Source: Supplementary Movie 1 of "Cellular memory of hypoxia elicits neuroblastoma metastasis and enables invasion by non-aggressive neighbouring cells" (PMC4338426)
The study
The authors culture human neuroblastoma cells at different oxygen levels, put them on the membrane or into the blood vessels of chick embryos, and ask whether earlier oxygen conditions affect how the cells behave there.

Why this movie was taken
It is part of the intravenous injection experiments. SK-N-AS human neuroblastoma cells expressing EGFP (green) were injected into a blood vessel of a chick embryo at embryonic day 3. The embryo was moved to a glass-bottom dish and filmed live outside the egg at 37 °C by epifluorescence. There is one panel and one colour. It probably matches a figure image taken 40 min after injection, in which the embryo's eye is in view; the frames carry no labels. The oxygen preculture of these cells is not stated. The methods give a x10 objective and 500 frames at 29 frames per s (about 17 s) for such videos; the file seems to show each frame twice. No clock or scale bar is printed.

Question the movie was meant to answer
Where are the injected cells in the embryo soon after injection, and what is each of them doing?

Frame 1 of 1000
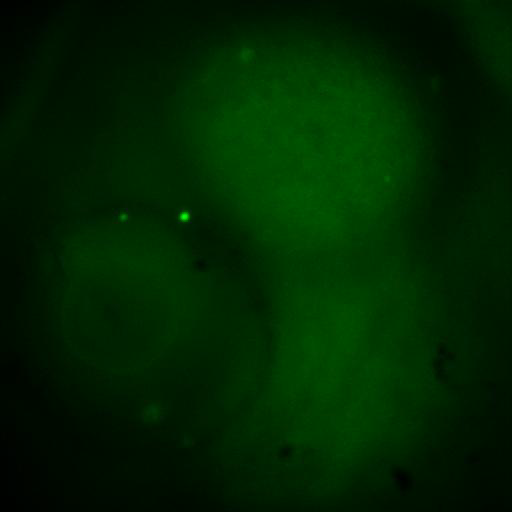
The system is the head of a day-3 chick embryo carrying human neuroblastoma cells in its blood. At this age the heart already pumps blood through arteries into a simple, still remodelling plexus of thin-walled vessels around the brain and eye, and veins return it. Only the SK-N-AS cells carry EGFP; weak tissue autofluorescence shows the round eye, probably with the lens at its centre, beside a large brain vesicle, probably the midbrain. Blood and vessel walls are unlabelled, so a tumour cell also serves as a tracer of flow. A circulating cell can be swept along by each heartbeat, roll or stall against endothelium, or lodge where a vessel is too narrow. About 17 s spans many heartbeats, enough to separate these states but too short to expect extravasation or growth.

Now, a few separate cells have reached the head, which implies transport by blood from the injection site. One strongly fluorescent cell and a weaker one sit along the margin of the eye nearest the brain, both compact and round, without visible protrusions. Fainter, blurred spots over the brain and below the eye are probably cells deeper or out of focus. A single frame cannot tell which cells are arrested and which are travelling, nor whether each is inside a vessel.

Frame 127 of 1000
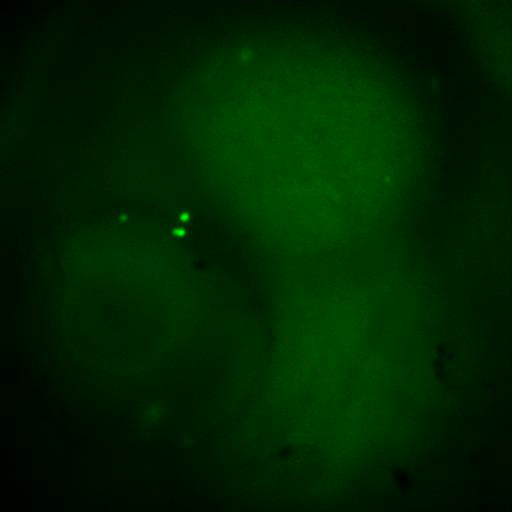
The circulation has just delivered more tumour cells to the eye margin, and they have stopped there. At about 0.3 s a dim, patchy EGFP signal appears beside the resting bright cell, and within a frame or two it sharpens into a bright body with two lobes, as if carried up into focus from a deeper vessel. This body then slides about four cell diameters back toward the eye, turning through roughly a quarter turn and slowing to a stop by about 0.55 s. It has held its place for about 1.6 s. Such speed rules out crawling, and the followed approach rules out division of the resting cell.

The body is probably two adhering cells, because it keeps both lobes while it turns, though one deformed cell is possible. Holding still through what should be several heartbeats suggests lodging in a narrow vessel or sticking to endothelium; the frames cannot separate these. The bright cell and its weaker neighbour have also stayed put, so both appear arrested. Blood still flows nearby: from about 1.9 s a much dimmer, probably deeper cell is carried past the front of the midbrain and, in the current frame, toward the hindbrain.

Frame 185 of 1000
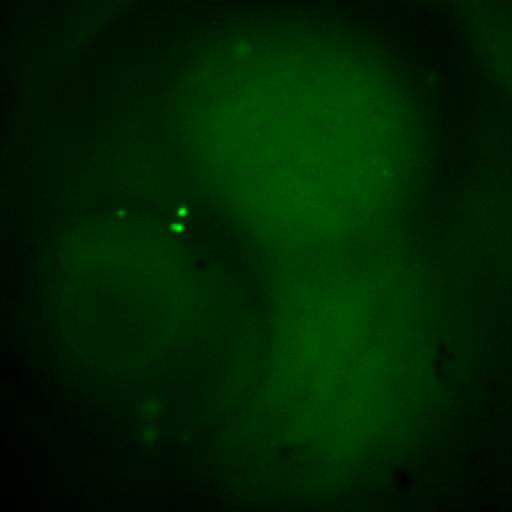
The circulation is still carrying tumour cells through the head, and one more has slowed and stopped. At about 2.4–2.6 s a cell runs along the roof of the midbrain from rostral to caudal, so fast that each exposure draws a short piece of its path, and so the curve of an otherwise unseen vessel. It covers about 150 cell diameters per second, roughly 2 mm/s if the resting round cell is 12–15 µm across. The dimmer, deeper cell seen earlier sweeps down the hindbrain at about 2.2–2.3 s, and at about 2.4 s a small sharp cell passes below the hindbrain.

Below the eye, a dim, blurred cell comes in from the rostral side at about 2.4 s, slows over 0.3 s and settles beside the spot already there by about 2.7 s. It stays for the remaining half second. Its slowing was followed frame by frame, so blood carried it in, though this is too short to exclude a brief stall.

The cells at the eye margin keep their spacing and shapes. In the last 0.2 s they and the brain spots shift together by nearly one cell diameter, so the whole head has begun to move and the cells remain arrested relative to the tissue.

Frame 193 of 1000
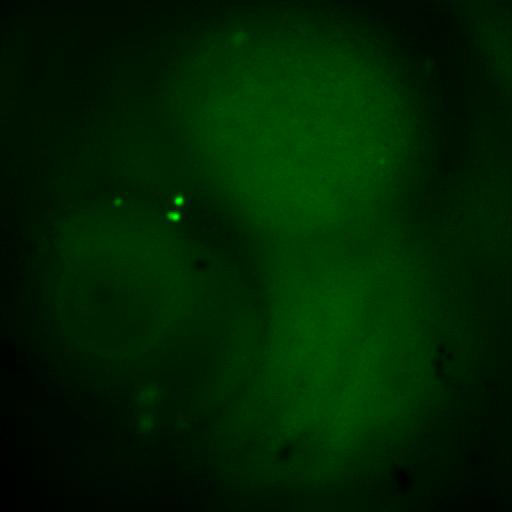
The tumour cells stay arrested while the whole head moves, carrying them with it. In about 0.14 s the three bodies at the eye margin, the spots over the brain and those below the eye all shift together by slightly more than one cell diameter. Their spacing hardly changes, so none of them was swept along or rolled by flow. The two-lobed body keeps its shape, and the newest cell below the eye keeps its distance from its neighbour, which makes lodging there more likely than a momentary stall, though it has been followed for only about 0.6 s.

The cause of the movement is uncertain. The pulse of the beating heart could rock the head, but such a shift should reverse within a beat, and it has not done so yet. The dark specks stay fixed, so they are not part of the embryo; if they lie in the optics, a stage movement would look the same. No new cell visibly arrives.

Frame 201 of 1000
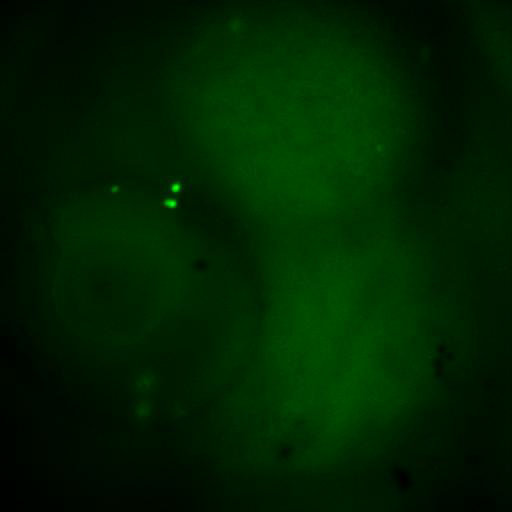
The tumour cells remain fixed in the head tissue, and the movement looks less like a heartbeat. Over another 0.14 s the eye, the brain vesicle and every EGFP body move together in the same direction, by about one and a half cell diameters, while the dark specks stay put. The movement has now run at a fairly even pace for about 0.28 s without reversing. Chick hearts at this age beat roughly two to three times a second, so a pulse-driven rocking should have slowed or turned back by now. A moved dish or stage, or drift of the whole embryo, is more likely.

The spacing within the eye-margin group holds, so blood flow is not displacing these cells. The newest cell below the eye has stayed beside its neighbour for about 0.75 s, probably more than one heartbeat, which favours lodging. An even fainter spot nearby also travels with the tissue and may be another, deeper arrested cell. No new cell streaks through.

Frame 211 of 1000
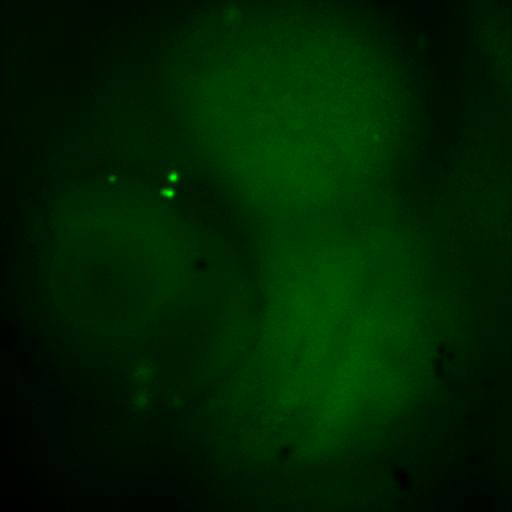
The arrested tumour cells are still being carried by the head, but the movement is now slowing. Over about 0.17 s the eye, the brain vesicle and every EGFP body shift by a little over one cell diameter in the same direction as before, and most of that shift comes early. The "fairly even" pace in the last note therefore no longer holds, and a steady drift fits less well. A jolt to the dish or stage that is dying away fits, and so would a slow rocking nearing its turning point. A heartbeat at the usual two to three per second remains unlikely after roughly 0.45 s in one direction, unless this heart is beating slowly; a reversal would reopen the question.

The round cell and the two-lobed body keep their spacing and shapes. Below the eye the pair holds together, and the fainter third spot, now clearer, keeps its distance from them, which supports a third arrested cell there, perhaps coming into focus. No new cell visibly arrives.

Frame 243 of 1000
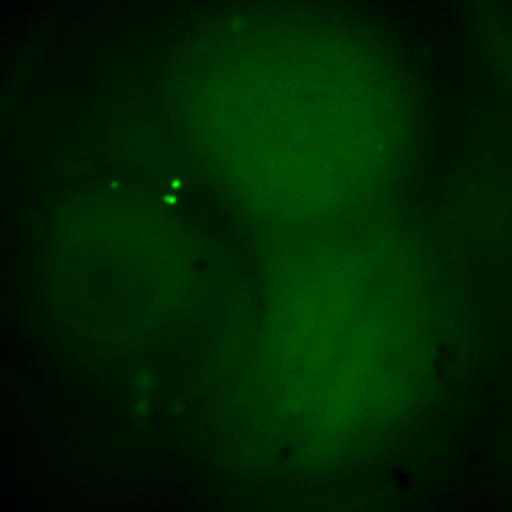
The tumour cells stay arrested while the head reaches the end of its excursion and starts back, carrying them with it. The tissue stops at about 3.7 s, having moved some five to six cell diameters in roughly 0.7 s. It then reverses, and by the current frame the eye, the brain vesicle and every EGFP body have returned by about one cell diameter, gathering speed on the way. The reversal comes too late for a pulse at two to three beats per second, so the heartbeat is not the main cause. A brief push or twitch followed by recoil fits better than a steady drift.

The spots over the brain shift slightly further than the cells around the eye, so the head may tilt or bend a little. Stage movement alone would shift everything equally, so the embryo itself probably moves in the dish, though the movie does not show what moved it.

The eye-margin cells keep their spacing, so the movement has not dislodged them. The newest cell below the eye has now stayed beside its neighbour for about 1.5 s, probably several heartbeats, which strengthens the case for lodging or adhesion. No new cell visibly arrives.

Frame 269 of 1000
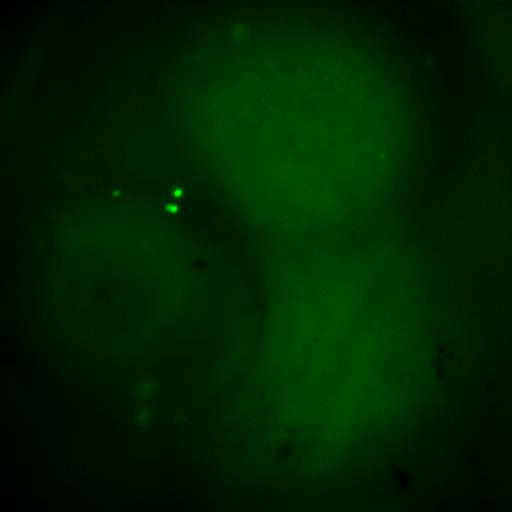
The tumour cells stay arrested in the head for a further 0.45 s while the tissue carries them about one cell diameter back toward its starting position, at a nearly even, slightly slackening pace. The eye, the spots over the brain, the eye-margin group and the pair below the eye all travel nearly the same distance, so this stretch gives little further sign of the head turning. A smooth return after one quick excursion suits an elastic recoil of the embryo or of whatever holds it. It is already longer than an expected heartbeat, which again argues against the pulse as the main cause.

The two-lobed body at the eye margin keeps its proportions, one lobe brighter than the other, and lies tilted by about ten degrees from the way it first settled. It may therefore be free to rock slightly where it is held, while its distance from the round cell is unchanged. The newest cell below the eye has held beside its neighbour for nearly 2 s. No new cell visibly arrives, and none leaves.

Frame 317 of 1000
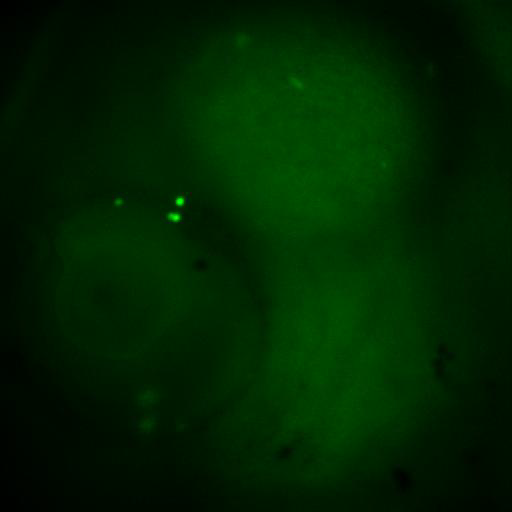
Blood is still moving through vessels around the brain and has brought another tumour cell into view, while the cells at the eye stay arrested. At about 5.1 s a blurred cell appears in the gap between eye and brain. Within 0.3 s it runs rostrally past the eye-margin group, climbs along the front of the midbrain and turns over its roof. In the current frame it is the short oblique EGFP streak there. It averages well over a hundred cell diameters per second, between 1 and 2 mm/s if the resting cell is 12–15 µm across, so it is carried freely by flow. It enters the midbrain roof where an earlier cell crossed at about 2.5 s, so the two probably used the same vessel. Passing within a few cell diameters of the arrested group without slowing, it shows that flow nearby is not blocked, although it may lie in a vessel at another depth.

The round cell, the two-lobed body and the cells below the eye keep their spacing, the newest for nearly 3 s. Over 0.83 s all resting cells shift about one cell diameter, almost equally and more slowly than before, as the head continues to settle back.

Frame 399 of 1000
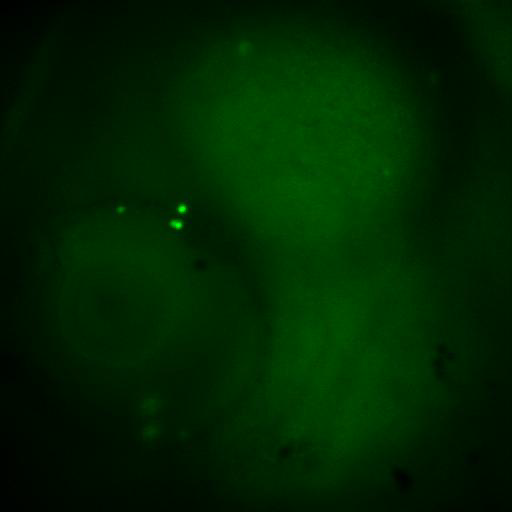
The circulation keeps sweeping some tumour cells through the head while others stay arrested. The cell seen as an oblique EGFP streak runs on caudally along the midbrain roof and down toward the hindbrain, fading after about 0.3 s. It was therefore in transit rather than newly lodged. Its step between frames rises and then falls by more than half, so its speed changes along the way, perhaps with the pulse or with vessel width. At about 5.6–5.8 s a second, fainter cell probably follows the back of the eye, reappearing further along the same curve. A brief streak then shows beside the most caudal brain. At about 6.4 s a dim cell slips past the arrested pair below the eye within about 0.1 s, moving caudally and away. Blood therefore still flows near those cells, though the passing cell could lie in a vessel at another depth.

The round cell, its weaker neighbour, the two-lobed body and the cells below the eye keep their spacing, the newest now for about 4 s. All move with the tissue by roughly one cell diameter over 1.4 s, ever more slowly, as the head settles back.

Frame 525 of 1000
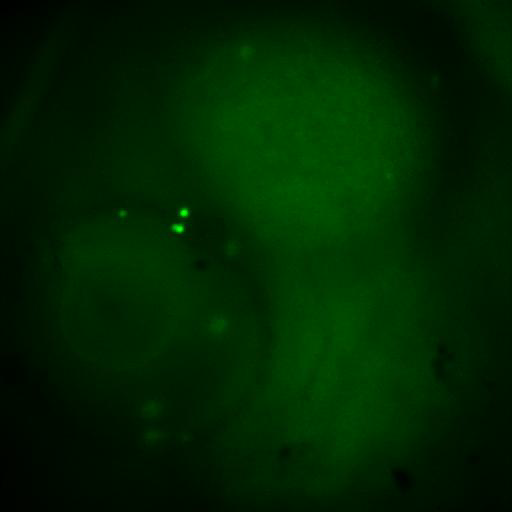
Blood flow is still bringing tumour cells into the vessels around the eye, and one of them has slowed sharply without fully stopping. A dim, patchy EGFP signal appears beside the two-lobed body about 1.1 s into this interval. Over about 0.2 s it runs some ten cell diameters along the back of the eye, at a little under 1 mm/s if the resting cell is 12–15 µm across, and then brakes within a few frames. Consecutive frames follow it, so it is one cell.

The blurred cell then stays for about 0.8 s. It is almost still at first, then slips by about one resting-cell diameter, or half its own blurred width. It may be rolling, or squeezing through a narrow segment, though defocus limits that reading. In the current frame another faint cell has just entered beside the eye-margin group, where the first one came in. It has moved about four cell diameters since the previous frame, so it is still in rapid flow. The two probably share a feeding vessel; whether this one will stop is unknown.

The earlier arrested cells keep their spacing, those below the eye included, now for about 6 s in the newest, while the tissue drifts only half a cell diameter.

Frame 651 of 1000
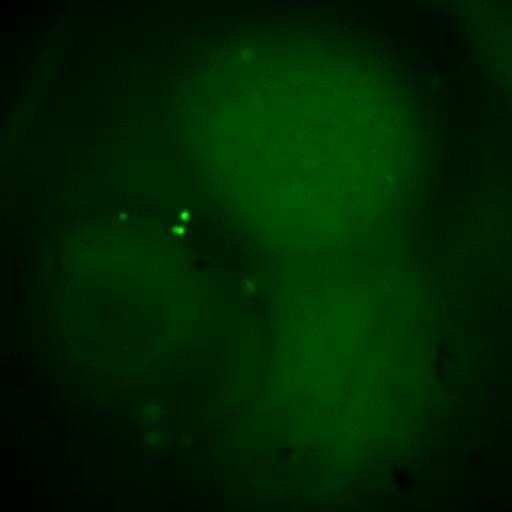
Some tumour cells are moving through the vessels between eye and brain in jumps and pauses, rather than flowing freely or staying arrested. The upper cell runs about five cell diameters further and stops dead within 0.1 s. At the same time the blurred cell lets go, slides about seven diameters around the back of the eye in 0.25 s and stops again, sharper and brighter because it has moved closer to focus.

This second cell holds for about 0.8 s, roughly two heartbeats, creeping by less than a cell diameter. It then speeds up over a few frames and is swept away along the curve behind the eye and forward beneath the hindbrain. It covers some eight diameters in a single frame, probably about 3 mm/s, and is gone by about 10.4 s. Its path continues the one a passing cell probably took at about 5.7 s. A pause followed by release into fast flow suggests weak adhesion or a tight segment that blood pressure overcomes. The upper cell then creeps only about half a diameter in 2 s, but may yet release.

The round cell, the two-lobed body and the cells below the eye remain arrested, the newest for about 8 s.

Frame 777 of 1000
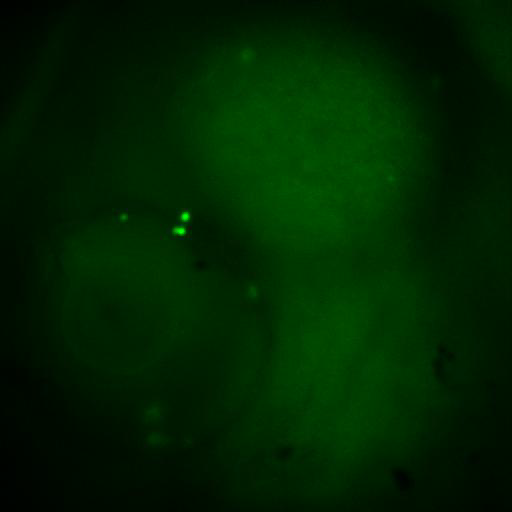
Between eye and brain, one tumour cell is creeping along its vessel while the other cells stay arrested. Over about 2.2 s this dim cell moves nearly one bright-cell diameter further from the eye-margin group, while the surrounding tissue and resting cells shift less than a fifth as much, so head drift does not explain it. It advances in small, uneven steps, continuing its earlier course away from the group. The pace, probably several micrometres per second, is far above known crawling speeds of tumour cells and far below the passing cells seen earlier. Blood pressure is therefore probably pushing it against strong resistance, through rolling adhesion or a tight segment. The tissue glow pulses faintly about 2.3 times a second, close to the 2.5 Hz heart rate reported for this stage (PMC3402486), so the heart is beating normally while the cell creeps.

Below the eye, the newest cell, now in place for over 10 s, has lost its round outline and tapers toward the faint third spot, as if being drawn into a narrow segment there. The round cell, its weaker neighbour and the two-lobed body keep their spacing. No bright cell passes through in this interval, though a very dim one could be missed.

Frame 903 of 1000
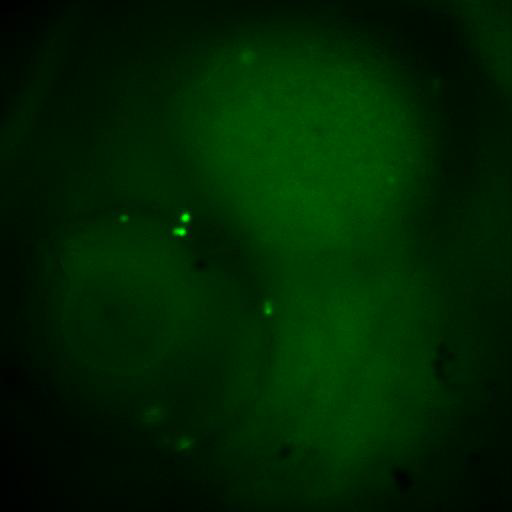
Blood is still pushing tumour cells forward in bursts, and one that looked arrested has let go. Below the eye, the lower cell of the resting pair, tapered toward the faint third spot, rounds up and leaves after holding for just over 12 s. Consecutive frames follow it sliding about four cell diameters in roughly 0.2 s and stopping again at the third spot, where it becomes brighter and sharper. This is one continuous movement, so neither a separate loss and arrival nor a focus change is needed to explain it. Earlier notes were therefore too confident in treating this pair as stably lodged. A dim spot now lies just behind the recaptured cell; it may be the third body displaced, or a part of the cell itself.

Between eye and brain, the creeping cell advances over two cell diameters, much of it in one burst of under 0.2 s, and then almost stops. It becomes sharper and lengthens along its path, with a brighter leading end. This suits entry into a narrow segment, though better focus or a cell pair could contribute. The eye-margin cells remain arrested.

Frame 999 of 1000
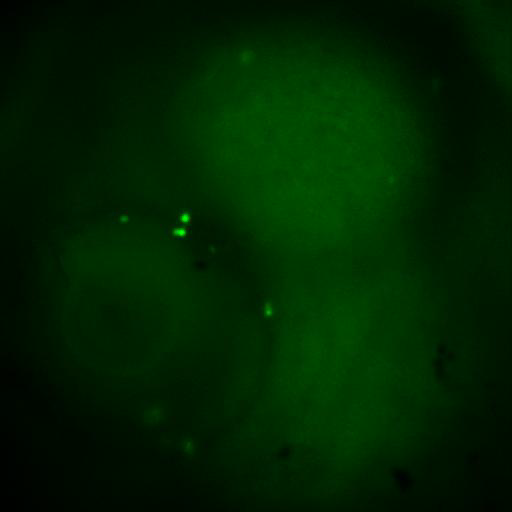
Blood is still delivering tumour cells to the head as the movie ends, while those already held by vessels differ in how firmly they are held. At about 16.4 s a cell emerges beside the eye-margin group, crosses the midbrain, and then draws one long streak down the hindbrain before vanishing near the more caudal brain, all within about 0.25 s. On its fastest stretch it moves several hundred cell diameters per second, probably several millimetres per second, which suggests a larger vessel. In the last frames a small, faint cell enters beside the eye-margin group, where two earlier cells came in. It is still moving, and whether it will stall cannot be known.

The elongated cell barely advances beyond the head's own drift over 1.65 s and stays stretched along its path, which fits wedging in a narrow segment. Below the eye, the recaptured cell slips about half a cell diameter within the first 0.4 s, dims, and then holds, so "stopping again" in the last note did not mean fixed. The round cell, its weaker neighbour and the two-lobed body never release, the first two throughout the roughly 17 s. No cell visibly leaves a vessel, though unlabelled walls limit that judgement.

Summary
In this day-3 chick head, blood carries neuroblastoma cells through unlabelled vessels, and each EGFP-expressing cell shows whether flow moves it or the vessel holds it. The tissue glow pulses about 2.3 times a second, close to the heart rate reported for this stage (2.5 Hz, PMC3402486). A round cell and its weaker neighbour at the eye margin never release (0–17 s). A two-lobed body, probably two adhering cells, slides in beside the round cell at 0.3–0.55 s and stays, tilting slightly. Other cells sweep around the brain at about 2, 2.5, 5.3 and 16.5 s, at roughly one to several millimetres per second. Below the eye, a cell slows and stops at about 2.7 s, holds for just over 12 s, then slides four cell diameters in 0.2 s and catches again, slipping slightly afterwards. Between eye and brain, from about 8 s, cells run, pause, jump and creep: one is swept away at 10.3 s, another ends elongated and nearly still. The head moves five to six cell diameters at 3.0–3.7 s, then recoils ever more slowly and is nearly back by 11 s, carrying the arrested cells. The quick excursion and smooth recoil do not fit the heartbeat; what moved the embryo is unresolved.

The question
Partly answered. The injected cells lie at the eye margin, below the eye, between eye and brain, and probably over the brain. The round cell and its weaker neighbour keep their spacing throughout (frames 1, 201, 269, 651 and 999), and so does the two-lobed body once lodged, so these are arrested. Other cells pass freely (frames 141–153, 297–333 and 955–967), stall and are swept off (frames 475–601), creep and wedge (frames 529–999), or release and re-lodge (frames 865–881). The movie cannot show which vessels hold them, whether narrowness or adhesion does so, or whether any cell is already outside a vessel. No exit is visible, and 17 s is too short to judge extravasation. Dim fixed spots over the brain could be autofluorescence.

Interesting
First, arrest is reversible: a cell held for 12 s tapered toward the next site, broke loose and was followed to its new place. A still image may therefore overcount stable lodging. I am fairly sure of the event, but it is one cell. Continuous tracking for an hour, with differently coloured cells, would give dwell times.

Second, the gap between eye and brain appears to be a junction. Cells repeatedly appear beside the eye-margin group. Some run caudally behind the eye and stall there, while another ran rostrally past the same group and over the midbrain without slowing. This could mean vessels of different width or depth, or an artery beside a vein. I am fairly sure of the routes, less so of the vessels. Labelled plasma and endothelium would show calibre and connections; matched beads and integrin blockade would separate fit from adhesion.

Third, the two-lobed body lodged beside a resting cell, and the released cell caught at a faint spot already present in frame 1. Arrested cells might trap others, or these sites may simply be narrow. With two cases, confidence is low. Many arrests could be mapped against chance and vessel geometry, with cell–cell adhesion reduced.

